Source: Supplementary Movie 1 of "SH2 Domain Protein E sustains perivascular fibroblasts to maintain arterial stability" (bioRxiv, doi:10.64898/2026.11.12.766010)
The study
The authors use zebrafish embryos mutant for she, a gene expressed in endothelial cells, to ask what She does in the developing dorsal aorta, the main trunk artery, and in the cells and matrix around it.

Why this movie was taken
It follows the trunk vessels of two living embryos over the same period. Both are homozygous she mutants. The top panel ("she-/-; fli1:she") also carries a transgene that supplies She to endothelial cells and serves as the control; the bottom panel ("she-/-") is a sibling without it. Green is kdrl:GFP, which labels vascular endothelium. Confocal time-lapse from 3 to 5 days post-fertilization (dpf), one image every 30 min over 40 h, played at 10 frames per second. No running clock or scale bar is visible in the frames supplied, and individual vessels are not labelled; the caption says the dorsal aorta is in view.

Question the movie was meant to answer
How do the shape and width of the dorsal aorta behave between 3 and 5 dpf in the two embryos, and do they differ?

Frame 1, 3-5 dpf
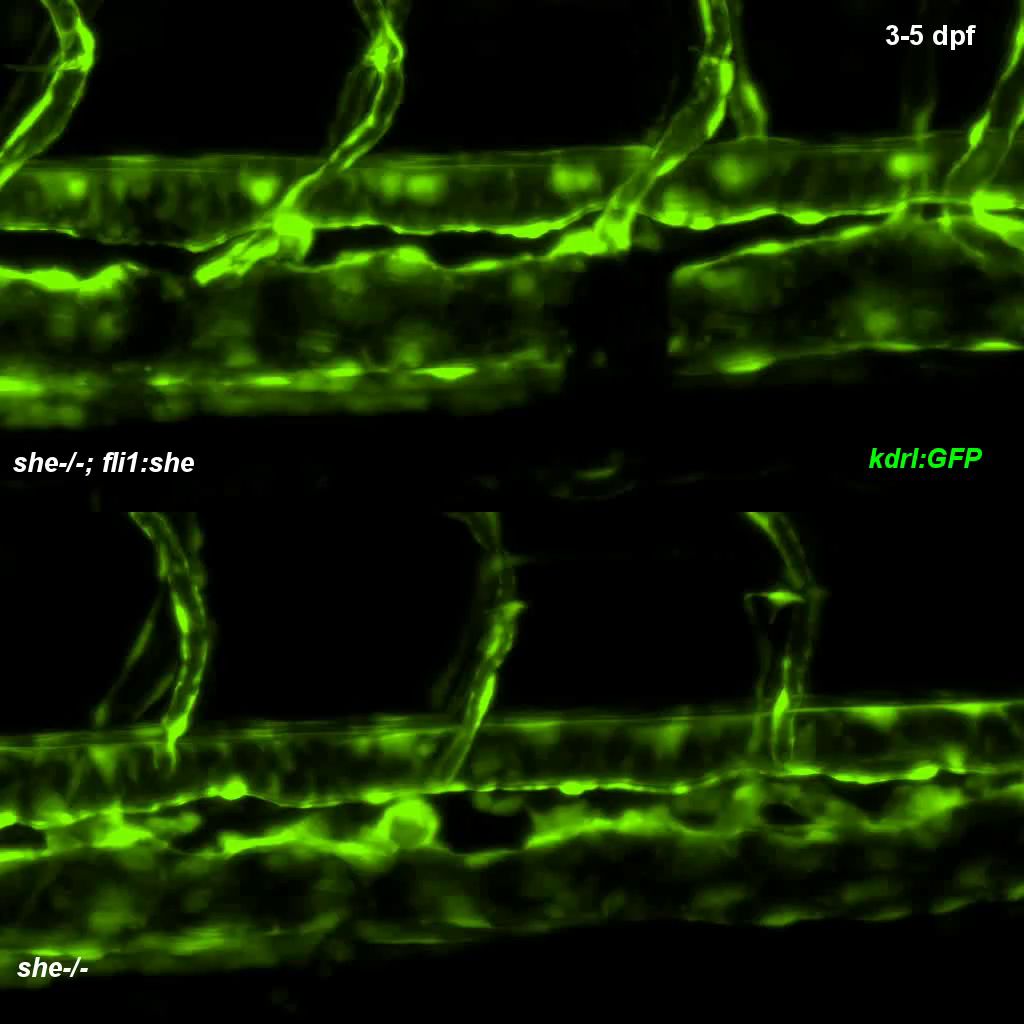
The dorsal aorta, the trunk's main artery, carries blood under pulsatile pressure from the heart. Its wall is a single endothelial layer, surrounded by matrix and by mural cells being recruited around these stages; kdrl:GFP shows only the endothelium. In other zebrafish work, aortic endothelial cells elongate along the flow between 48 and 72 hours, which reduces calibre [PMC11392406]. She has an SH2 domain, but in earlier work a transgene lacking that domain still rescued she mutants; She acts in endothelium as a brake on Abl signalling and keeps aortic cell number down [PMC10798624]. Because both embryos lack endogenous she, the comparison asks whether endothelial She alone is enough to control aortic shape and width.

At the start, both embryos have a continuous, open aorta of nearly equal width: the upper of the two long tubes, with the larger axial vein beneath it. Intersegmental vessels rise dorsally; in the rescued embryo some pass across the aorta toward the vein, suggesting venous connections. The break in that embryo's vein is probably signal blocked by pigment. In both, the aortic floor is brighter and more beaded than the roof. In the unrescued mutant, GFP-positive cells, one large and rounded, fill much of the space between artery and vein; they may be venous sprouts or blood-forming cells, but their identity is unresolved. No clear aortic defect separates the embryos yet.

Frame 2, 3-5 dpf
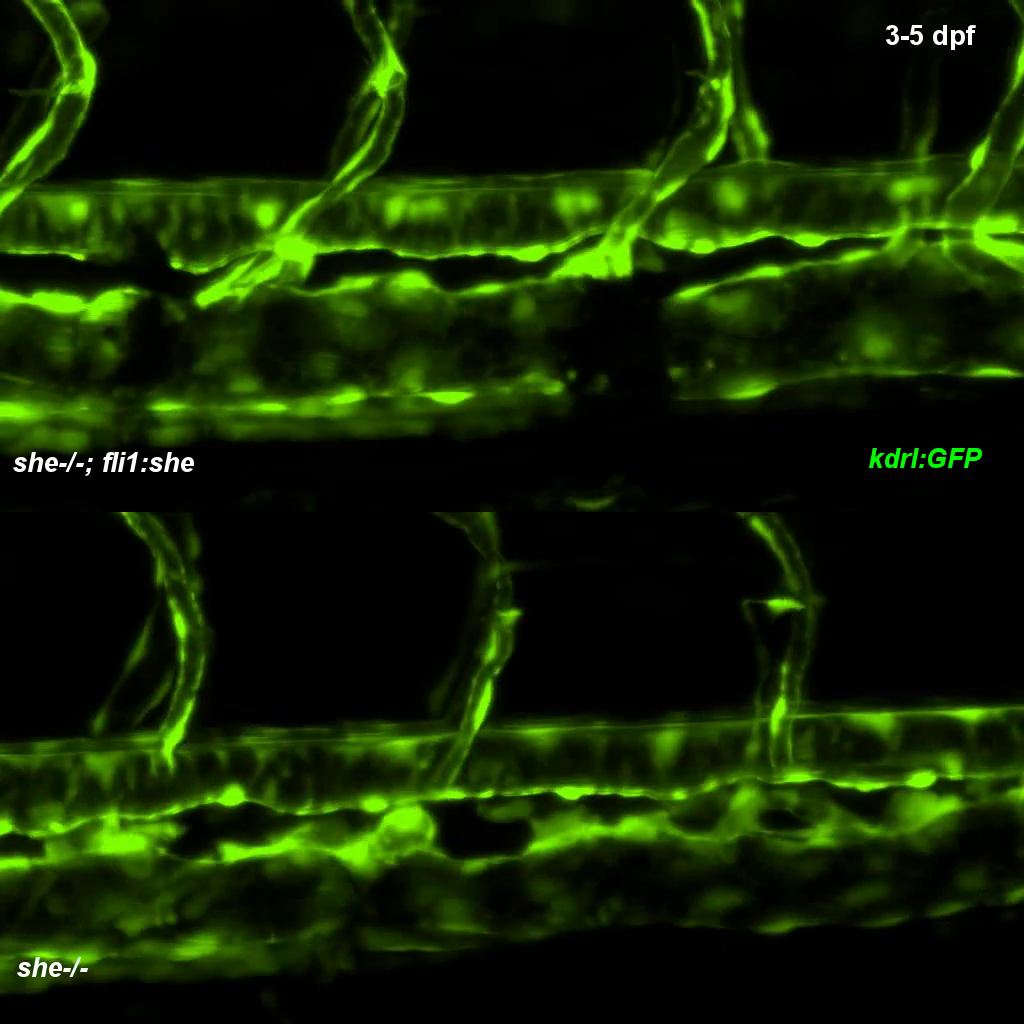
Both aortas hold their calibre over this half-hour. Roof and floor stay as far apart as before in each embryo. The rescued trunk drops in a single step with all its vessels together, as expected from the embryo being repositioned rather than from growth. Endothelial She has therefore not yet made a visible difference to aortic width.

The rescued aorta has probably not broken. The new dark gap in its floor continues through the space below and into the vein, which fits a pigment cell lying or spreading over the vessels better than endothelial loss.

The livelier cells lie between artery and vein in the unrescued mutant. The large rounded cell partly fills in its hollow, ring-like outline, which over one half-hour step need not be a lasting change, while the small pockets among the GFP-positive cells farther along were already open and change little. These cells may be reshaping or migrating, but this does not settle whether they are venous or blood-forming, or whether loss of She matters.

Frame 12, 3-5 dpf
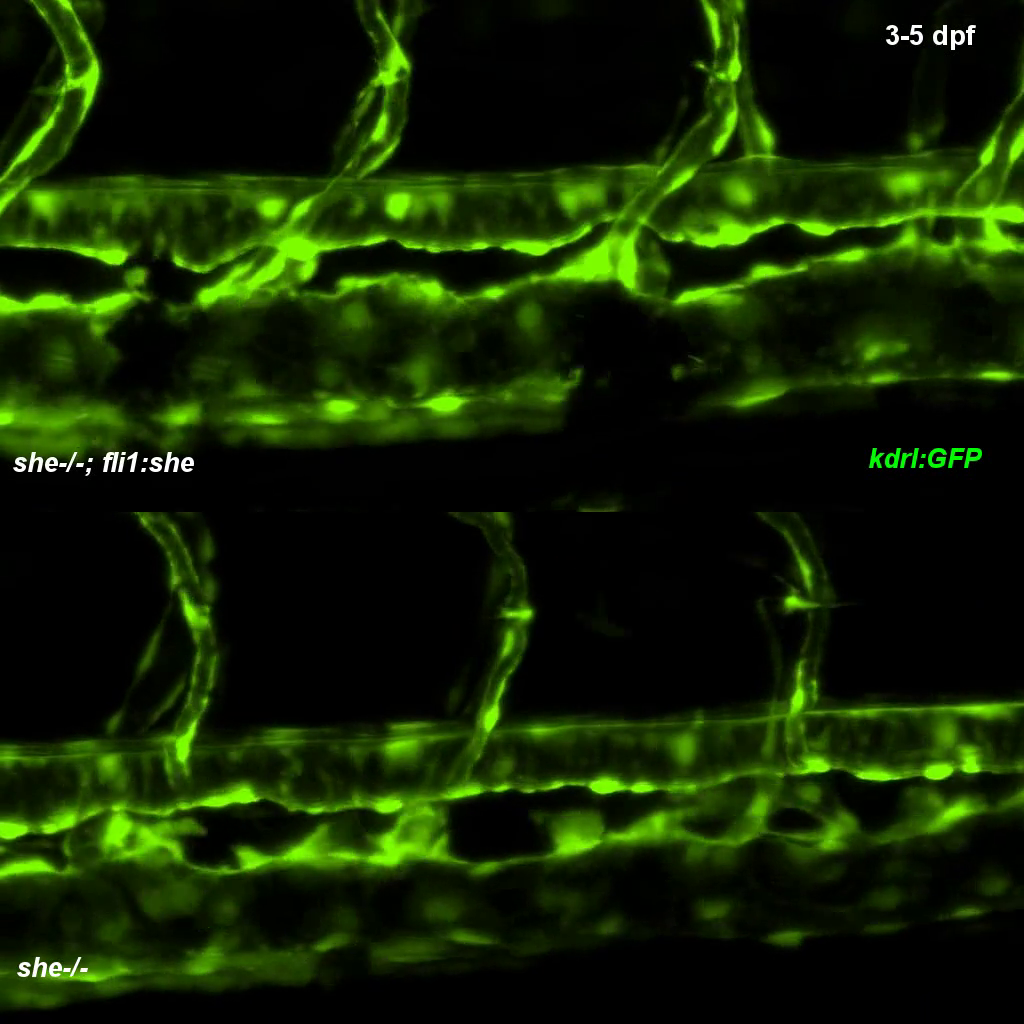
Both aortas have begun to slim. Over about five hours the floor draws slightly toward the roof in each embryo, taking roughly 5% off the width. The change is small and similar with and without She, so endothelial She still makes no visible difference to calibre; it may continue the narrowing that flow-aligned endothelial cells produce in normal zebrafish up to 72 hours [PMC11392406].

The tissue beneath the artery is remodelling more obviously. In the unrescued mutant, GFP-positive cells open out into separate columns and loops bridging aortic floor and venous roof. The pocket beside the rounded cell enlarges as a small cell or process inside it fades from view, by retraction, migration or leaving the focal plane. The rounded cell alternates between ring, crescent and irregular outlines while staying in place, so it is probably motile or a small lumenised sprout.

The rescued embryo remodels here too, with a rounded, hollow-looking bulge appearing beside an intersegmental vessel's venous connection about midway through the interval. This activity is therefore not unique to embryos lacking She, and may be normal venous or lymphatic remodelling, though the marker cannot tell which.

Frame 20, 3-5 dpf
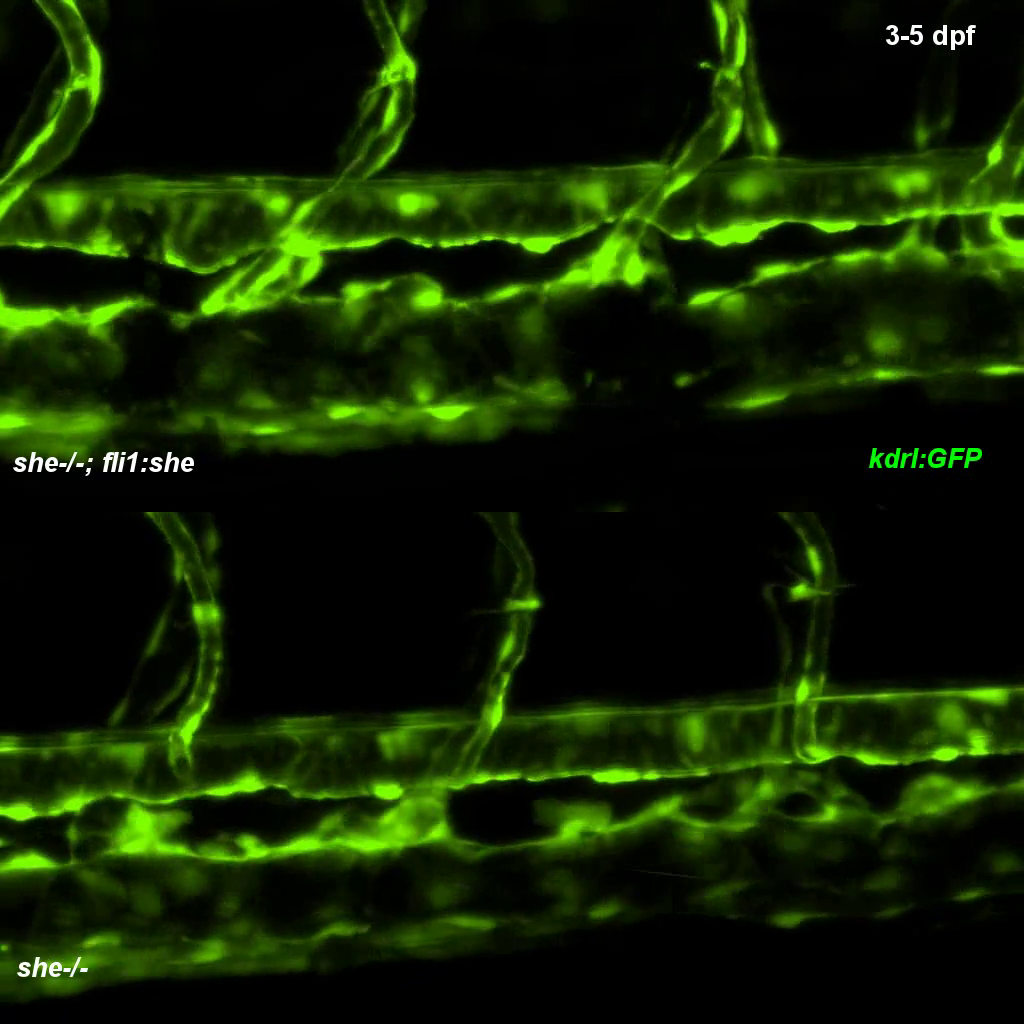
Both aortas keep slimming by a few percent over these four hours, so that each is now roughly a tenth narrower than at the start. The narrowing is shared, so a further period of flow and pressure has not exposed a difference due to endothelial She. In the unrescued mutant, artery and vein also shift dorsally together, as expected from growth or drift.

Beneath that artery, the endothelial or blood-forming cells keep rearranging. One cluster extends a blunt process into the neighbouring pocket; its tip briefly looks like a separate round body, then disappears back against the cluster or out of focus. This is probably a protrusion or a cell rounding up, but budding cannot be excluded. The pocket then lengthens as peaked cells lower onto the venous roof. The large rounded cell shows its ring again before filling in.

In the rescued embryo, the dark gap moves up over the aorta while the floor largely reappears, strengthening the pigment-cell reading. The hollow bulge at the venous connection fades late, perhaps hidden by the adjoining pigment or lost by remodelling.

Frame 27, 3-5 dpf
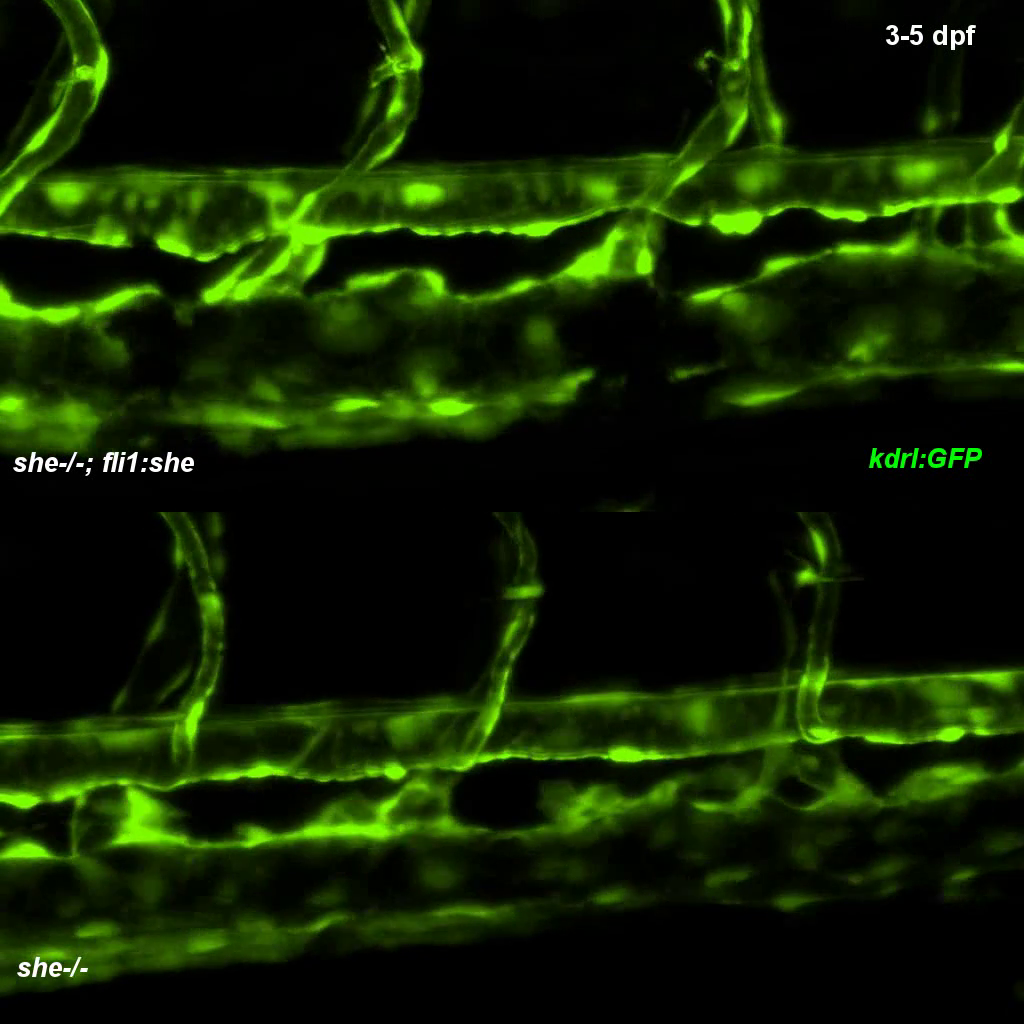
Both aortas continue to slim slowly and together. In each embryo the floor rises a little more than the roof, bringing the width to some 10-20% below its starting value, so endothelial She still makes no visible difference. The space between the vessels widens in both genotypes, partly because the floor lifts away from the vein as the artery narrows and partly perhaps through trunk growth or tilt.

The cells in that space in the unrescued mutant keep changing shape. One bright cell, beside a rounded hollow profile, draws in its blunt side process and becomes a column touching both artery and vein, while the profile's thin outer wall sharpens. The ring-shaped cell farther along again shows a dark centre. These are probably endothelial cells pulling on contacts or enclosing lumen, though focus shifts could contribute.

In the rescued embryo, the endothelium of the venous roof lifts into a smooth arch over a dark space, probably an outpocketing of the vein, and the feet of a nearby venous connection gather into a compact column. The aorta is now nearly free of the dark patch, further supporting a moving pigment cell.

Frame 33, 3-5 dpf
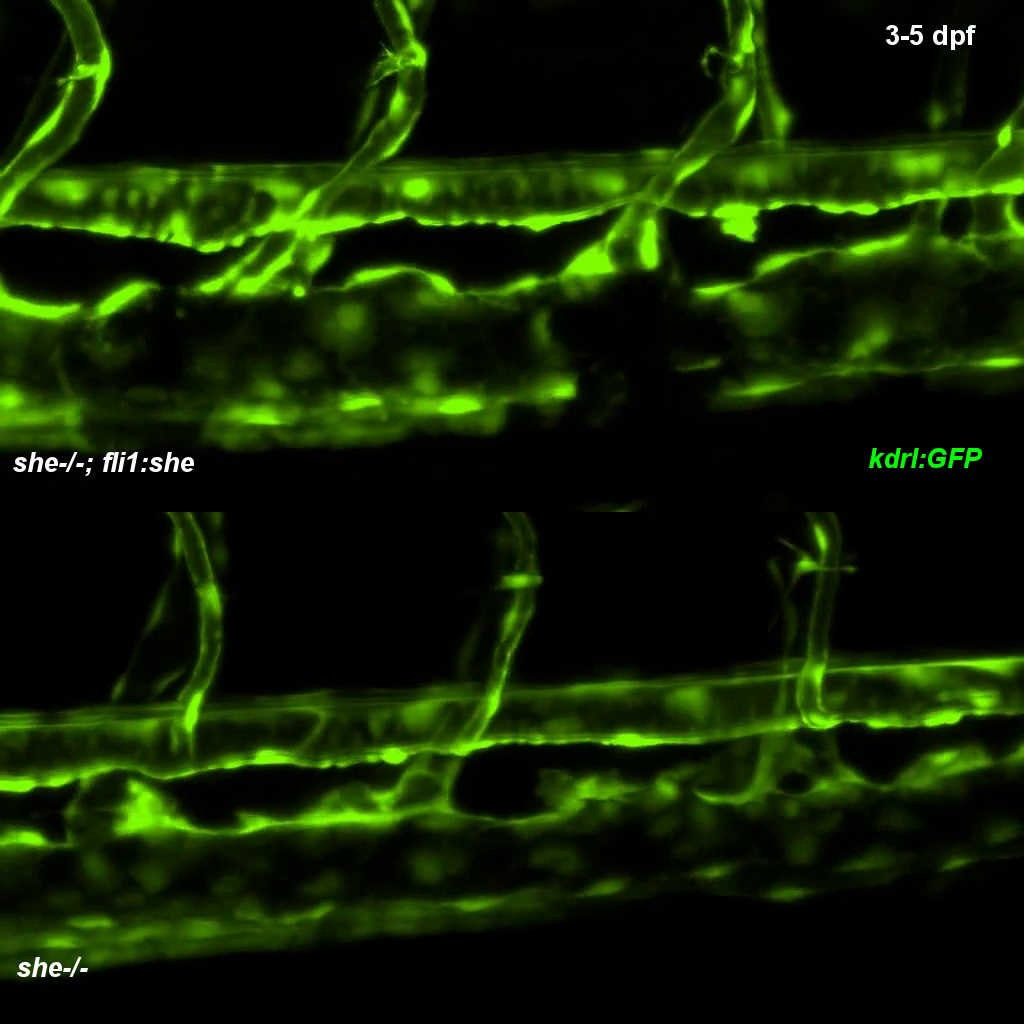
In the rescued embryo, one cell in the aortic floor is changing from a flat lining cell into a lobed body hanging below the artery. It thickens and dips ventrally, then about midway through the interval protrudes clearly, still attached. This resembles endothelial-to-haematopoietic transition, in which floor cells bend, round up and leave as blood progenitors. That process culminates near 48 hours [PMC6105311], so this would be a late example; kdrl:GFP cannot confirm the fate, and sprouting is possible.

Both aortas go on narrowing: the floor rises more than the roof in each, leaving both about 15-25% slimmer than at the start. The change is similar in both embryos, so it shows no clear effect of endothelial She.

In the unrescued mutant, the rounded profile's outer wall blurs and a brighter body appears inside only briefly, while the loop beneath the farthest intersegmental vessel shrinks. The ring-shaped cell lengthens into a column toward the rising floor, probably stretched between artery and vein.

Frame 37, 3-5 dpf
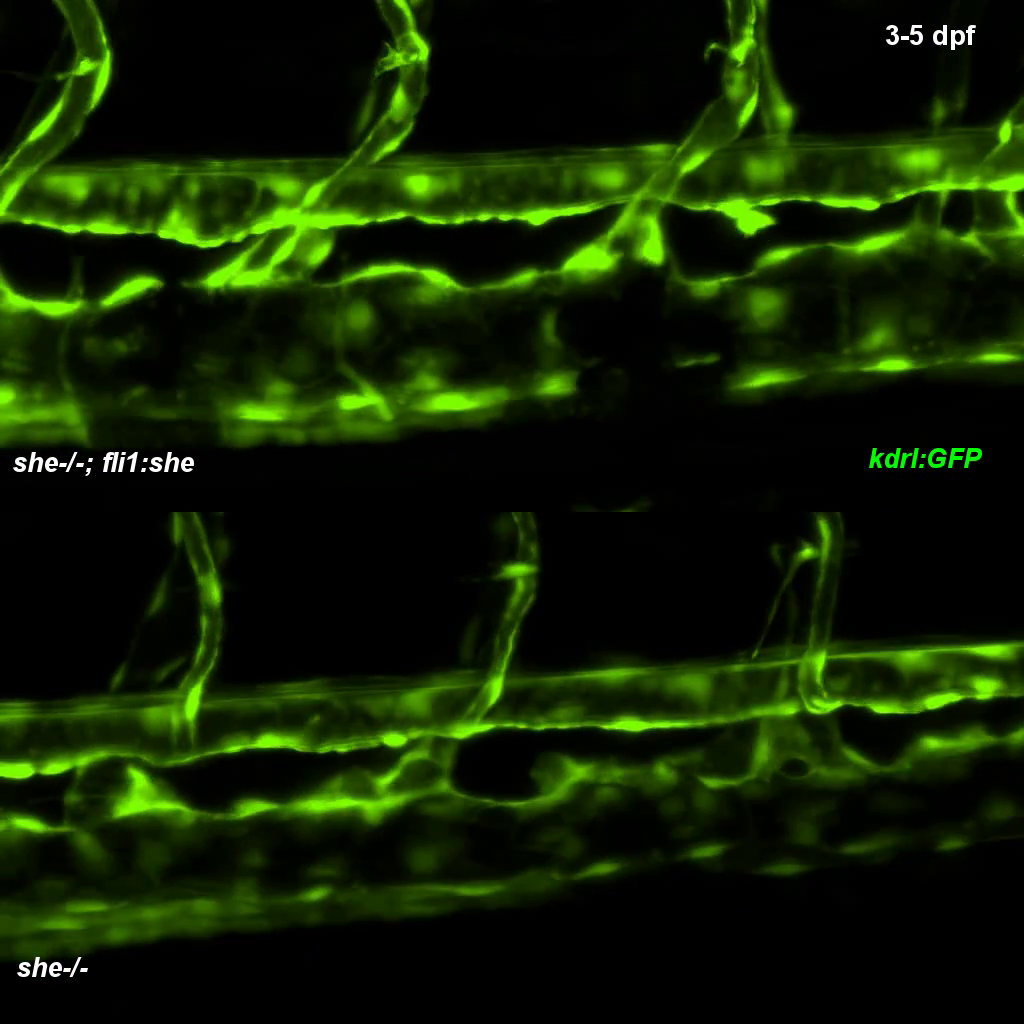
Endothelium around the trunk vessels keeps sending out and withdrawing processes while neither aorta changes much over these two hours. The rescued aorta has stopped narrowing; the mutant's loses perhaps another percent or two, too little to separate the embryos.

In the unrescued mutant, the farthest intersegmental vessel loses its short horizontal spikes. A thin process instead runs down toward the aortic roof and lengthens until it reaches it. This is probably endothelial exploration or sprouting, but it makes no proven connection. Below the artery, the bright column bulges ventrally, then returns to its triangular form, and a peak on the venous roof flattens.

In the rescued embryo, the protruding floor cell elongates, then pulls back into a compact wedge. It remains attached, so release as a blood progenitor is still unproven. A thin endothelial strand becomes visible crossing the vein from roof to floor, briefly kinking into a loop; in the caudal vein such strands arise by sprouting, lumen expansion or folding of the wall [PMC10706262]. The venous roof reappears beneath the floor cell, joining the nearby venous connection, which further supports moving pigment rather than a broken vessel.

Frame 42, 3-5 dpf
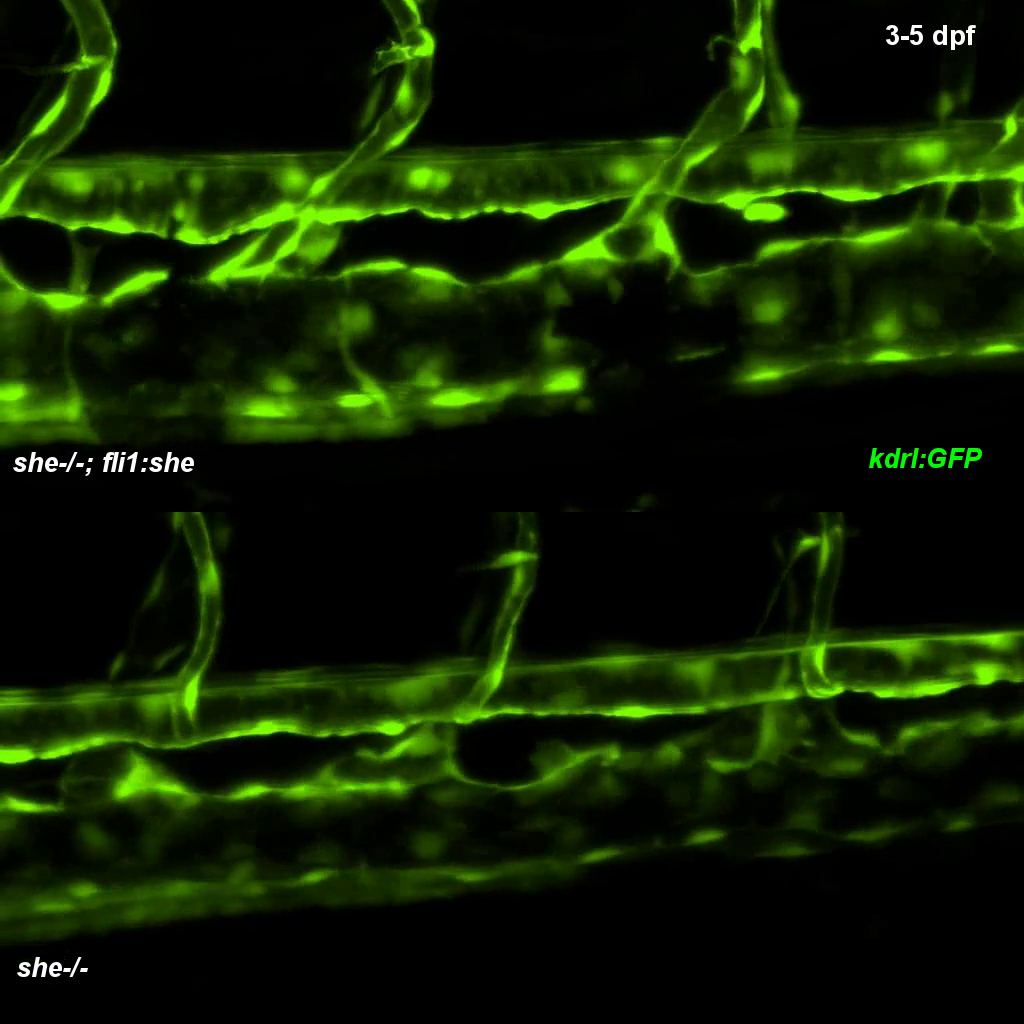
In the rescued embryo, the protruding cell in the aortic floor appears to be letting go. Its wedge rounds into a lobe on a narrow neck, swings along the floor while still attached, and ends as a smooth oval body with a thin dark gap above it. A bright bump stays behind on a continuous floor, so there may be two cells or one cell still linked to its base. This strengthens the case for endothelial-to-haematopoietic transition, in which neighbours close the wall as the cell leaves, though an attachment out of focus and the cell's fate remain unresolved. Nearby, the feet of a venous connection bow apart around a dark centre, perhaps a lumen or a gap between cells, and the strand across the vein persists.

In the unrescued mutant, the loop beneath the middle intersegmental vessel opens progressively into a shelf-like process under the artery, while the small hole beneath the farthest vessel disappears as its lower rim fades. These cells are probably rearranging contacts, though focus may contribute.

The mutant's aorta narrows a few percent more while the rescued one holds level. Both remain close in relative width, at about four-fifths of the start, so She's effect on calibre is not yet clear.

